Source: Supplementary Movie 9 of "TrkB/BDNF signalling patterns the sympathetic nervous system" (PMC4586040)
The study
The authors film fluorescent neural crest-derived cells of the primary sympathetic ganglia (PSG) in living slices of chick embryo trunk during the period when the ganglia move dorsally from beside the dorsal aorta, and test the role of nearby nerves and candidate signals.

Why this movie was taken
It is a bead test of one candidate, the secreted protein BDNF. Embryos were electroporated with an EGFP plasmid at stage HH 10, incubated about 72 h, and cut into transverse slices about 150 µm thick. A BDNF-soaked bead was placed (HH St. 25) at a site that PSG cells normally avoid. Single panel; labels at the start mark the PSG, the ventral root (VR, upper right) and the bead (BDNF, dotted outline, lower left). Cyan is presumably the EGFP label; red shows the bead and tissue background, but the colours are not explained. Confocal time-lapses in this study were taken every 5 min, usually for 12 to 16 h; no clock or scale bar is visible in the frames supplied.

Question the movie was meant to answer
Does an ectopic source of BDNF affect the protrusions, shape or position of PSG cells, and if so, how?

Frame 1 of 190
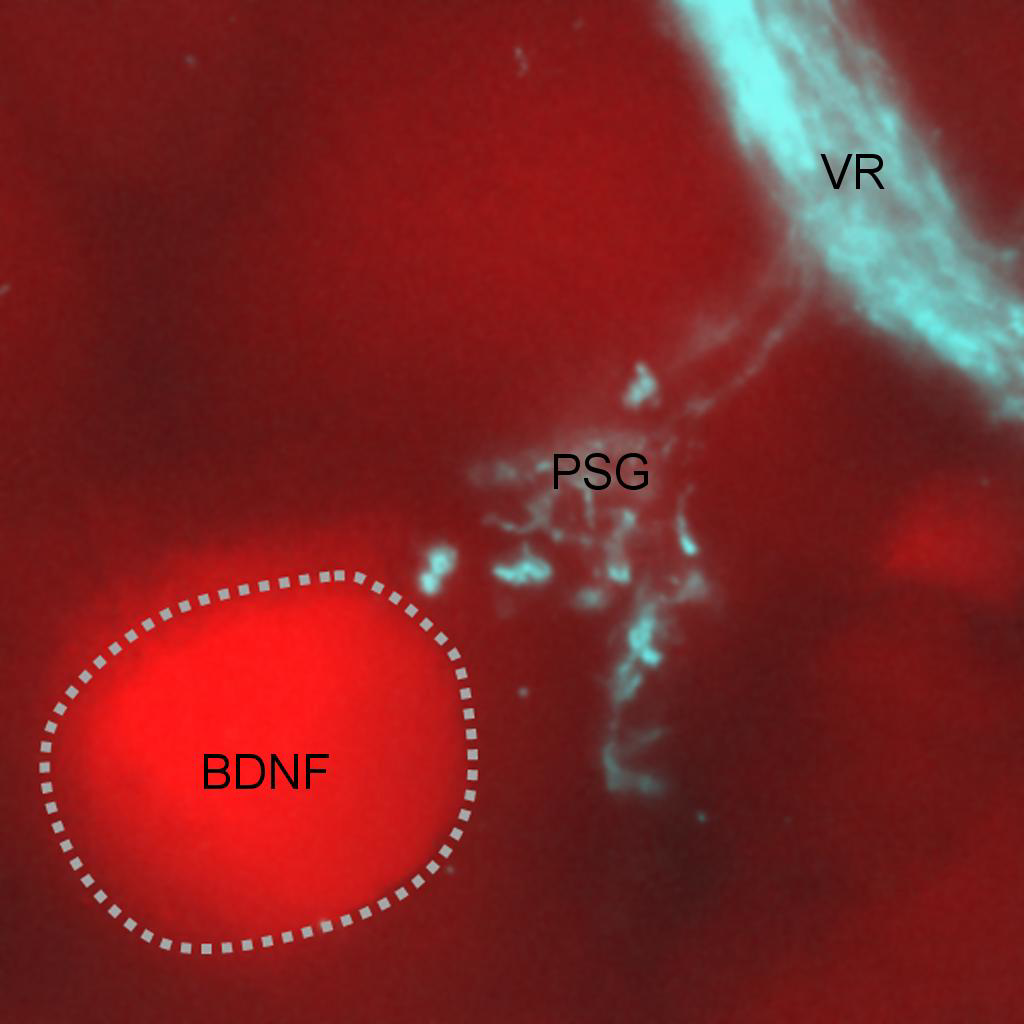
The labelled primary sympathetic ganglion (PSG) is a loose group of neural crest-derived cells lying between the ventral root and the bead. Trunk crest cells are known to gather beside the dorsal aorta, where BMPs start sympathetic differentiation. The ganglion is later remodelled, and its cells move dorsally to settle near the ventral root. Spinal motor axons and crest-derived glial precursors make up that root, and electroporating the neural tube can label both, which probably explains its dense EGFP. The thin labelled strands between the root and the PSG could be preganglionic axons of the forming ramus or processes that PSG cells have sent to the root; bead-free films from this study show growth in both directions.

BDNF signals mainly through the receptor TrkB, which can drive actin-based protrusion, motility and survival. In chick, TrkB-positive sympathetic precursors were found from St. 27 but not at St. 26 (PMC1805739), and this bead went in at St. 25, so an early TrkB response is not assured. If some PSG cells do respond, a source in territory they normally avoid should redirect their protrusions or bodies; without a control bead here, the bead's mere presence is an alternative cause.

At the start, the PSG is still dispersed: EGFP marks, probably mosaically, compact cells, short irregular processes and a ventral strand. One or two rounded cells already sit just off the bead's near edge, but no clear protrusion reaches it and no labelled cell is evident on it, so this is the baseline for any response.

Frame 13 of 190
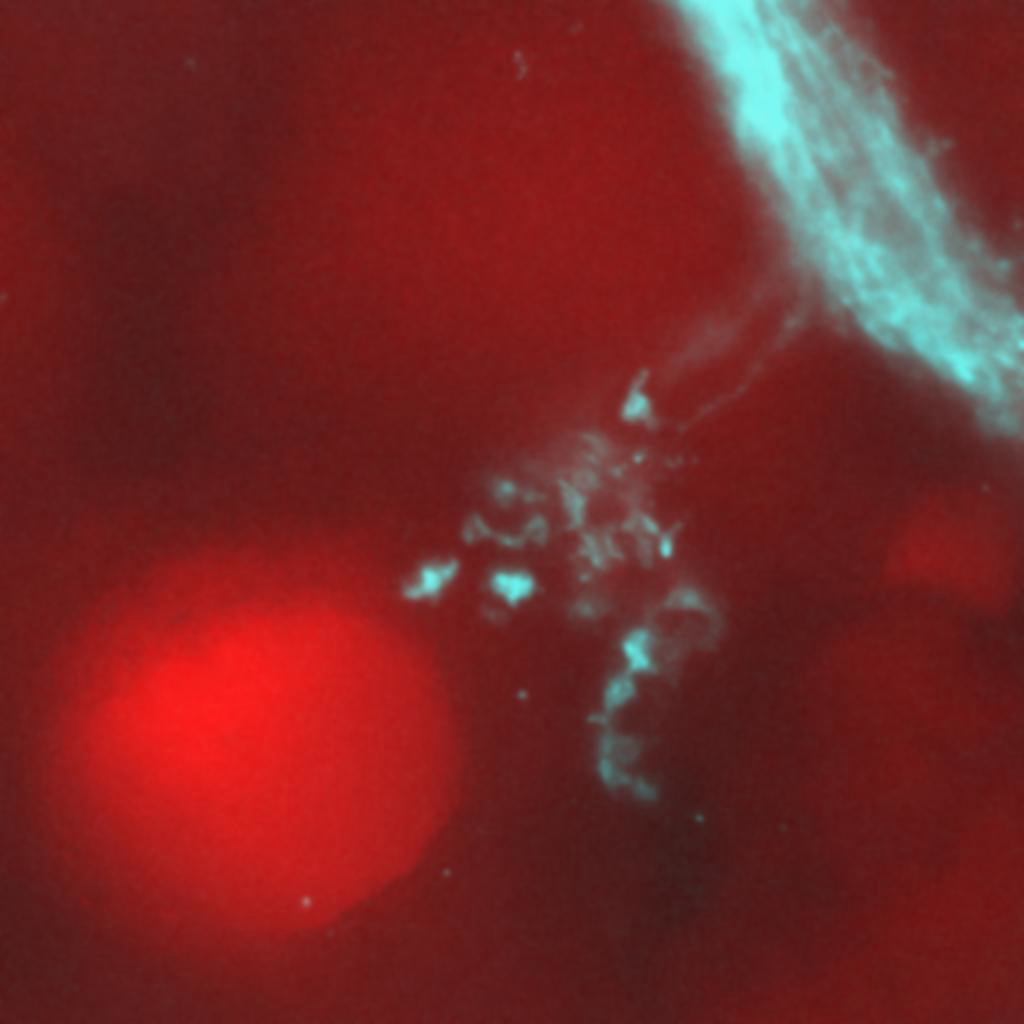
The PSG cells are actively remodelling their edges, and the first sign of reach toward the bead comes from the labelled body already nearest it. Its two rounded lobes have become one elongated shape, with a tapered tip pointing at the bead's margin, while the body has barely moved. This looks like protrusion ahead of any translocation, as expected if actin assembly is being biased locally, possibly by TrkB signalling, though two touching cells shifting could look similar.

The response is not yet uniform. The PSG cell nearest the ventral root has put out a thin process dorsally, away from the bead, and the next cell in from the bead has rounded up. Curved labelled processes elsewhere in the ganglion probably skirt unlabelled neighbours. One tip alone cannot separate attraction from random probing. The opening image is a held still, so these changes arose within the last few frames; the bead's dimming does not measure BDNF release.

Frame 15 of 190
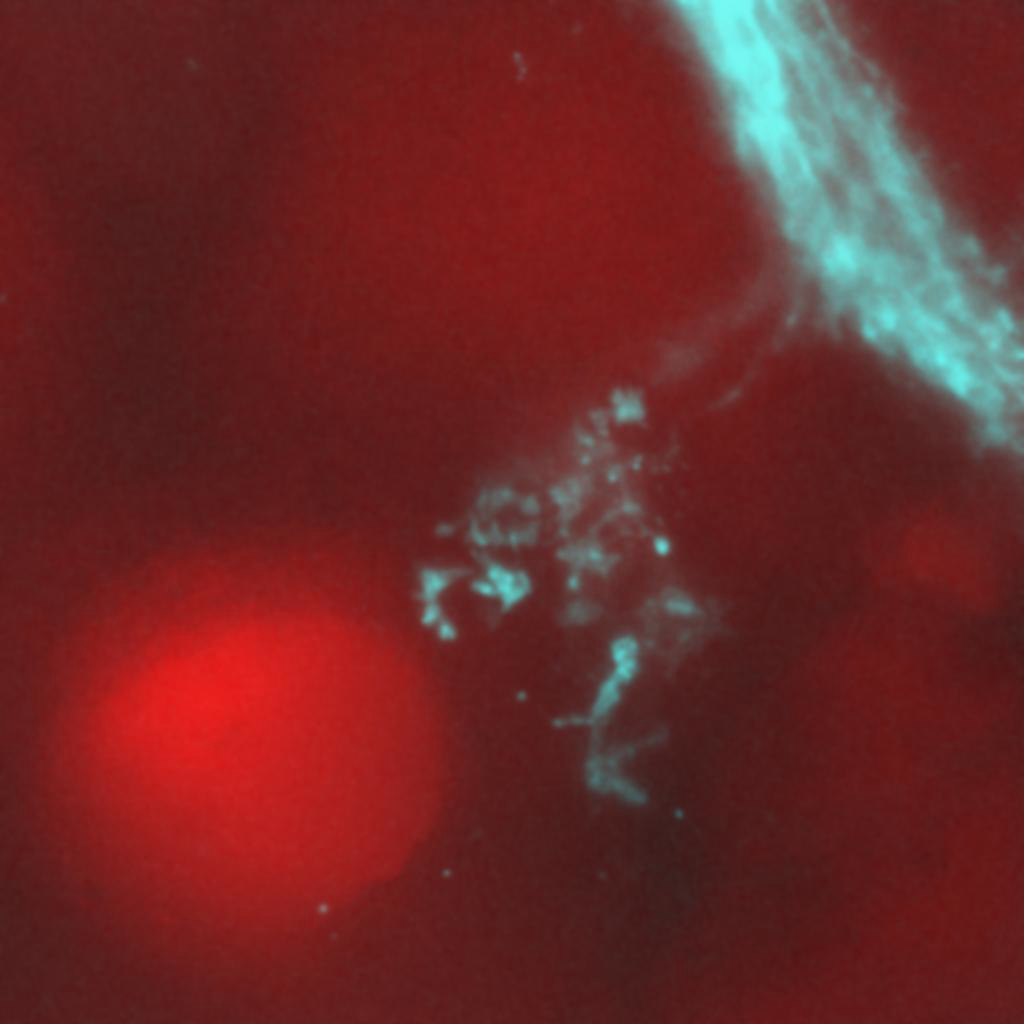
The PSG cells are extending and withdrawing processes within a few frames, and the side facing the bead is now somewhat favoured. The tip that the nearest cell pointed at the bead did not last: it was gone by the next frame, and the labelled body then spread into a lobed arc along the bead's margin, with one arm reaching back toward its neighbour. That makes my earlier reading of this tip as a first sign of reach too strong, since it looks more like probing.

Better evidence comes from the ventral strand, where a short stub has lengthened in each frame into a thin, filopodium-like process pointing at the bead. The second cell in has also pushed out a blunt process on its bead-facing side. Meanwhile the cell nearest the ventral root has lost its dorsal process and become compact.

Local TrkB signalling to actin could stabilise bead-facing protrusions in this way. However, the strand also extends a branch away from the bead, and no cell body has clearly translocated, so chance exploration remains possible.

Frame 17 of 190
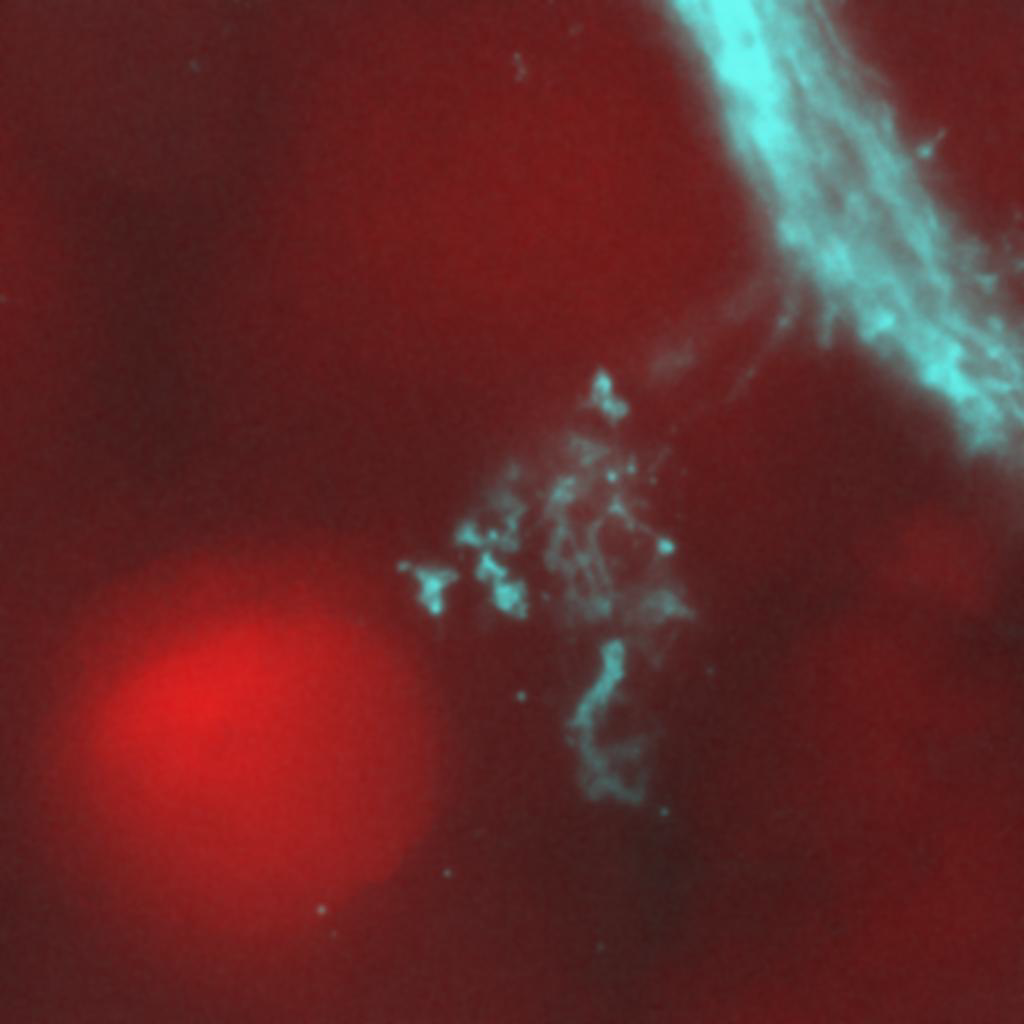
The PSG cells are still probing and withdrawing, and the bead-facing bias has become weaker. The ventral strand's thin process, which I took as the better evidence, shortened and was then gone two frames later, so BDNF had not stabilised it. The shaft at its base now bows slightly toward the bead, perhaps because the process was absorbed into it, though a shift of the whole strand could look the same.

The cell nearest the bead has drawn its arc into a compact wedge and put out a fine new tip that skirts the bead's edge. The next cell in has elongated dorsally, roughly along the bead's margin.

The cell nearest the ventral root extended a dorsal process, and its bulk then shifted slightly that way, as in a protrude-and-follow step. The root itself sprouts a small knob with a fine filament on the side away from the ganglion, probably a growth cone or glial cell, so such protrusion is not confined to the bead's vicinity.

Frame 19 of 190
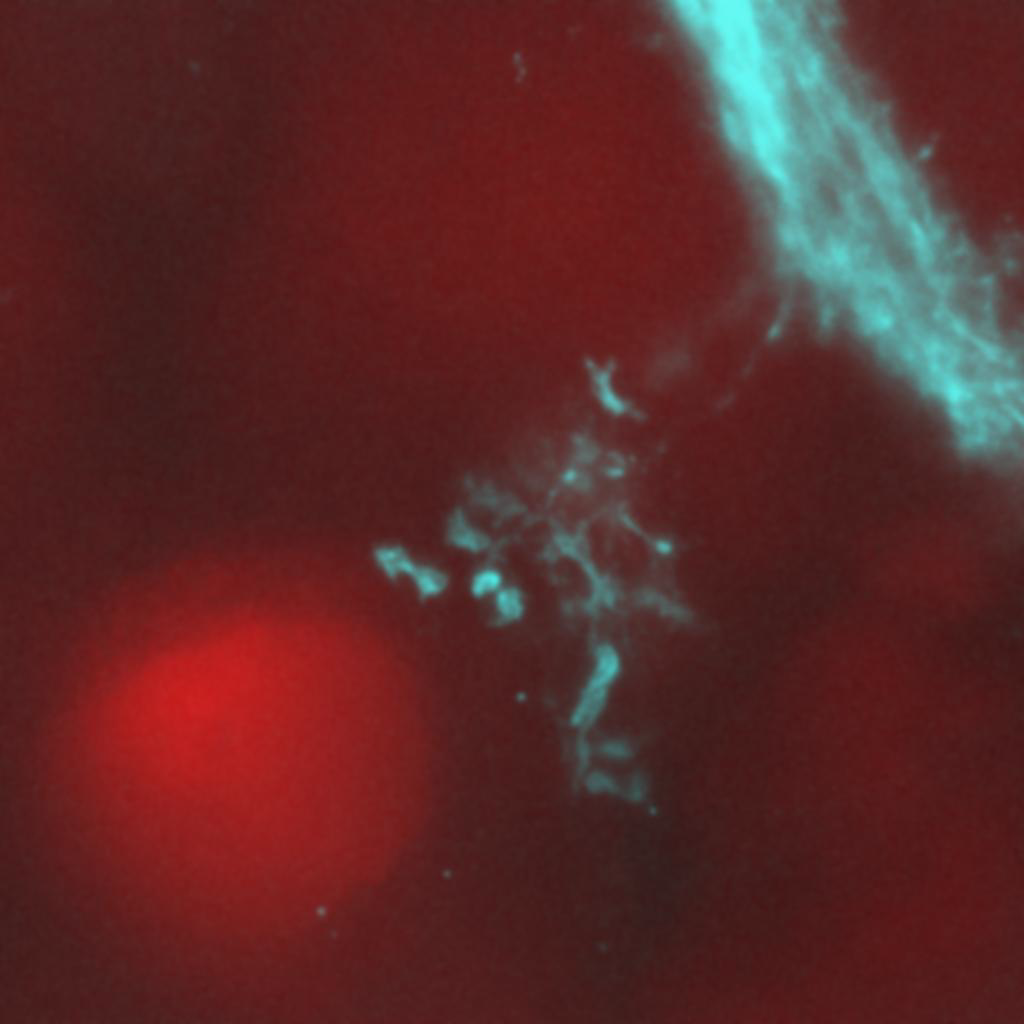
The PSG cell nearest the bead is now following a protrusion with its bulk, a step earlier probes did not reach. Its fine tip swelled into a knob beyond the wedge-shaped body, then became a thick leading lobe as the rear shrank. This suggests that actin extension held long enough for contents to flow forward, with the rear probably contracting. TrkB signalling could promote this, but the cell moves mostly along the bead's margin, closing on it only slightly, so contact guidance at the bead's edge also fits.

The next cell in behaves differently: its upper lobe rounded into a bright sphere, then opened into a crescent beside the lower lobe. That could be retraction, early division or blebbing.

The ventral strand's shaft has straightened, so its earlier bow was not a lasting turn to the bead. Meanwhile the cell nearest the root has stretched into a slender form with a forked dorsal tip, showing that reach away from the bead continues.

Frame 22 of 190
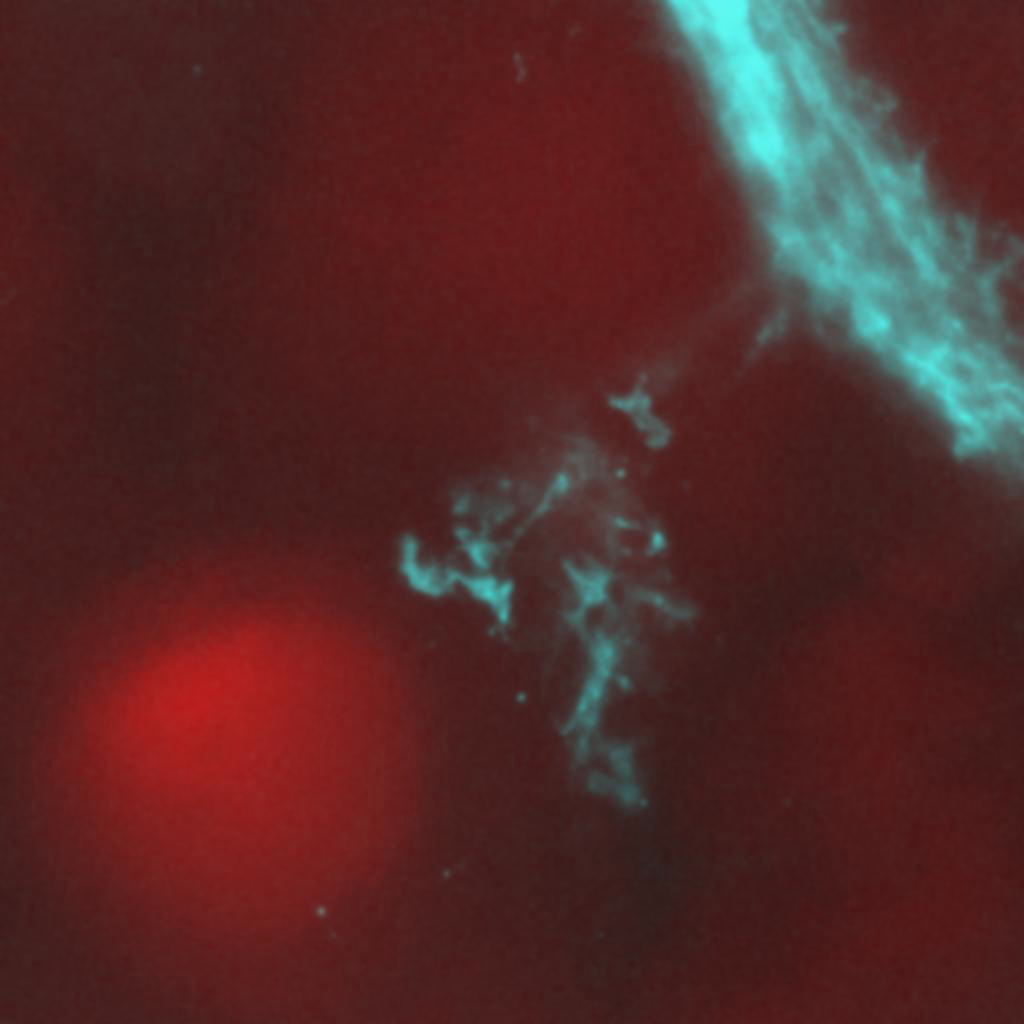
The PSG cell nearest the bead has not continued its advance. It links up with its neighbours while its leading lobe pulls back slightly toward the ganglion and swings dorsally, away from the bead. Its rear end and the next cell in come together to form a labelled bridge, briefly joined by a cell dorsal to them, and the bridge is still there, though thinner, in the current frame. Adhesion between crest-derived cells, probably cadherin-based, could hold the cell back, although overlap in depth could mimic contact.

The next cell's sphere and crescent have merged into one irregular body with a frilled ventral process, so retraction and re-spreading now fits better than the early division I raised.

The ventral strand has only a short bead-facing spur, and the cell nearest the root has withdrawn its dorsal fork and shifted toward the root. Movement thus remains mixed in direction, and my protrude-and-follow step looks like a transient excursion rather than the start of attraction to BDNF.

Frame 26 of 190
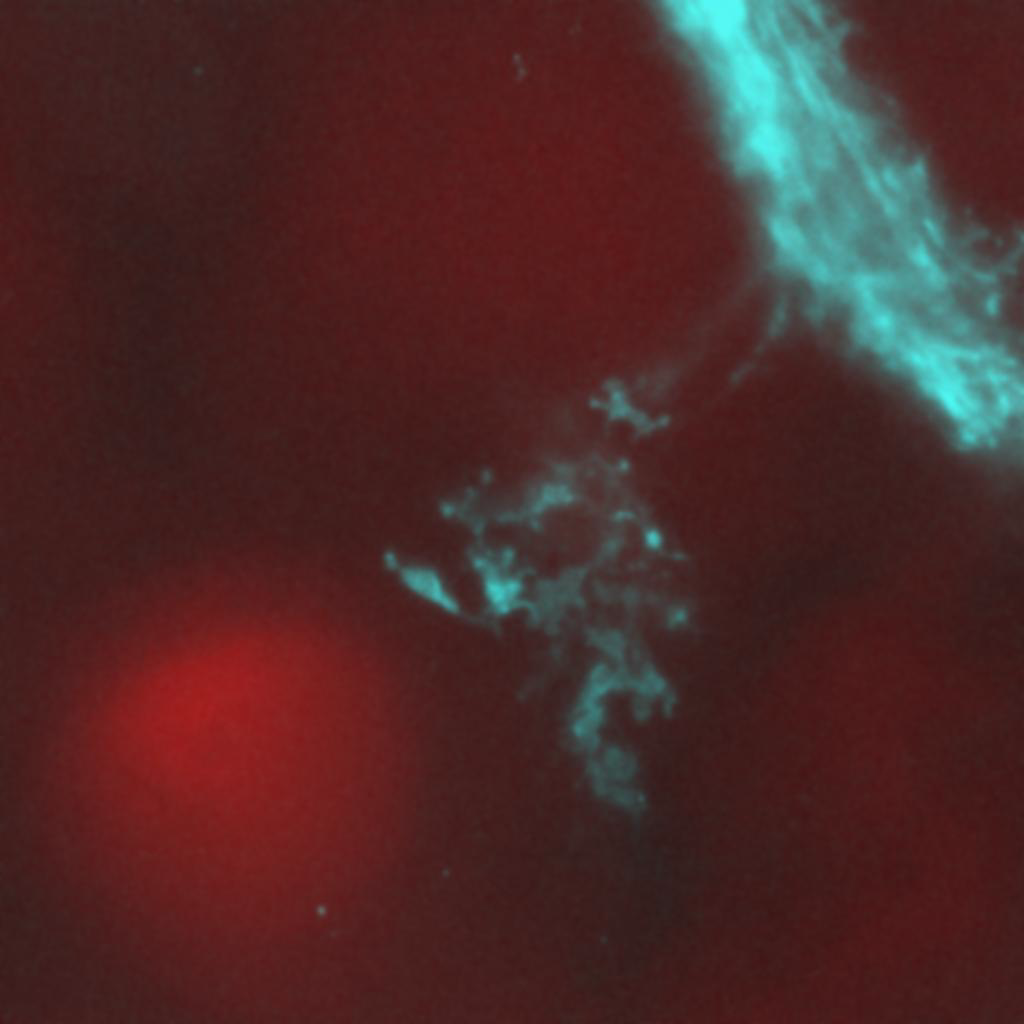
The PSG cell nearest the bead is loosening its link with its neighbours and polarising again. Its bridge thins and breaks up, and the cell becomes a compact spindle, then lengthens at both ends: a knobbed tip reaches outward from the ganglion while a fine tail runs back beneath the next cell. That is how a crest-derived cell looks with actin-driven extension in front and a still-adherent rear, so adhesion may now tether it only through the tail. Yet its bulk has hardly moved, and its axis runs past the bead's dorsal edge rather than into it, so BDNF may be promoting elongation without steering it.

Deeper in the ganglion, a star-shaped cell gives way to a smooth, faint disc that turns irregular one frame later. Brief rounding or a large bleb fits better than completed division, although a cell entering from another depth could look similar.

The ventral strand forms a hook whose new arm points away from the bead, while its bead-facing process remains faint, so the ganglion as a whole is still not turning toward BDNF.

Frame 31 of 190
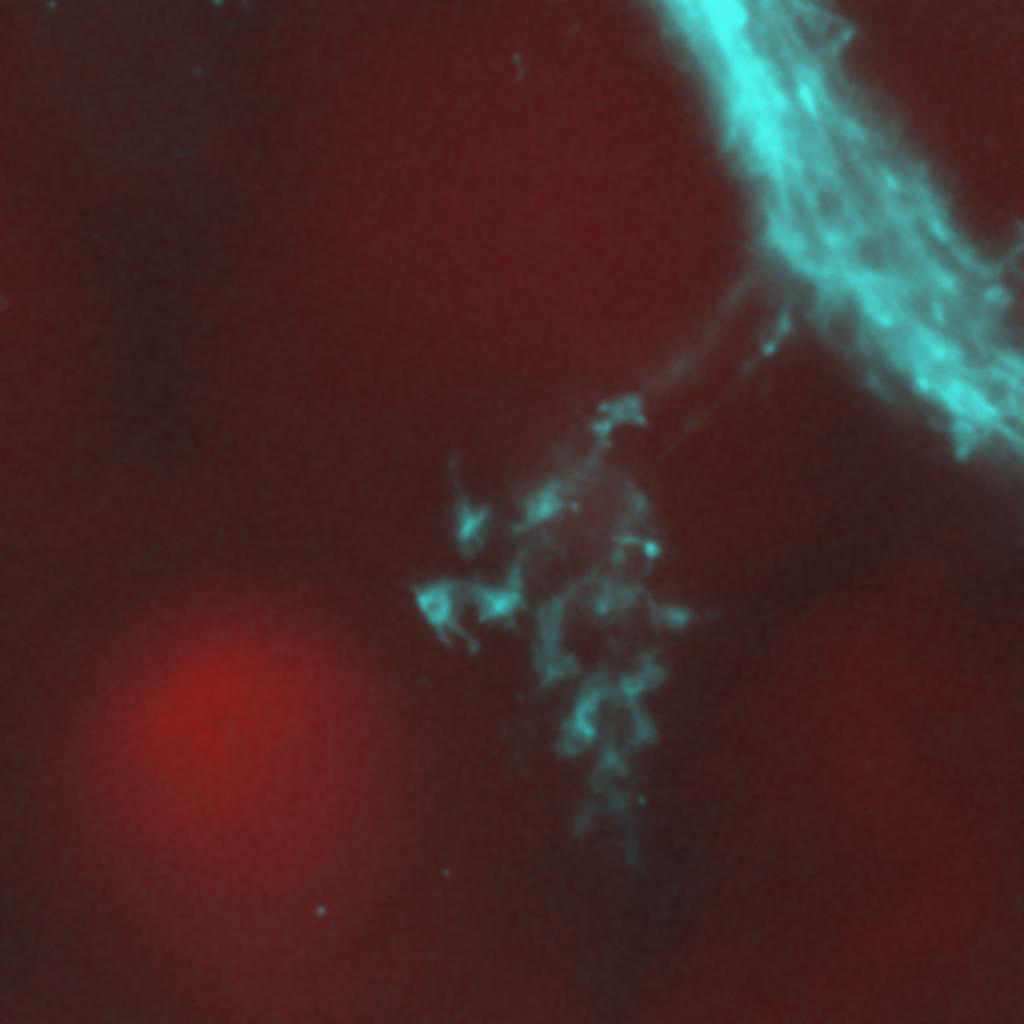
The PSG cell nearest the bead is collapsing its polarised shape and rejoining its neighbour instead of advancing. Its knobbed tip retracts, then the tail comes free of the next cell, yet the rounded body does not move outward. My suggestion that the tail tethered it therefore looks too simple: the front had already withdrawn before the rear let go. One frame later it shoots out a fine process past the bead's dorsal edge, but this mostly withdraws as a new bridge forms to the next cell. Rapid actin turnover with renewed adhesion would explain this; lasting stabilisation by BDNF would not.

The cell dorsal to it draws into a compact body and sends a thin process dorsally, while one on the far side of the ganglion reaches away from the bead. The deep smooth disc gives way to curved processes without clear daughter cells, further weakening division. The ventral strand loses its faint bead-facing process and sprouts fine ventral tips, so activity is high but still undirected.

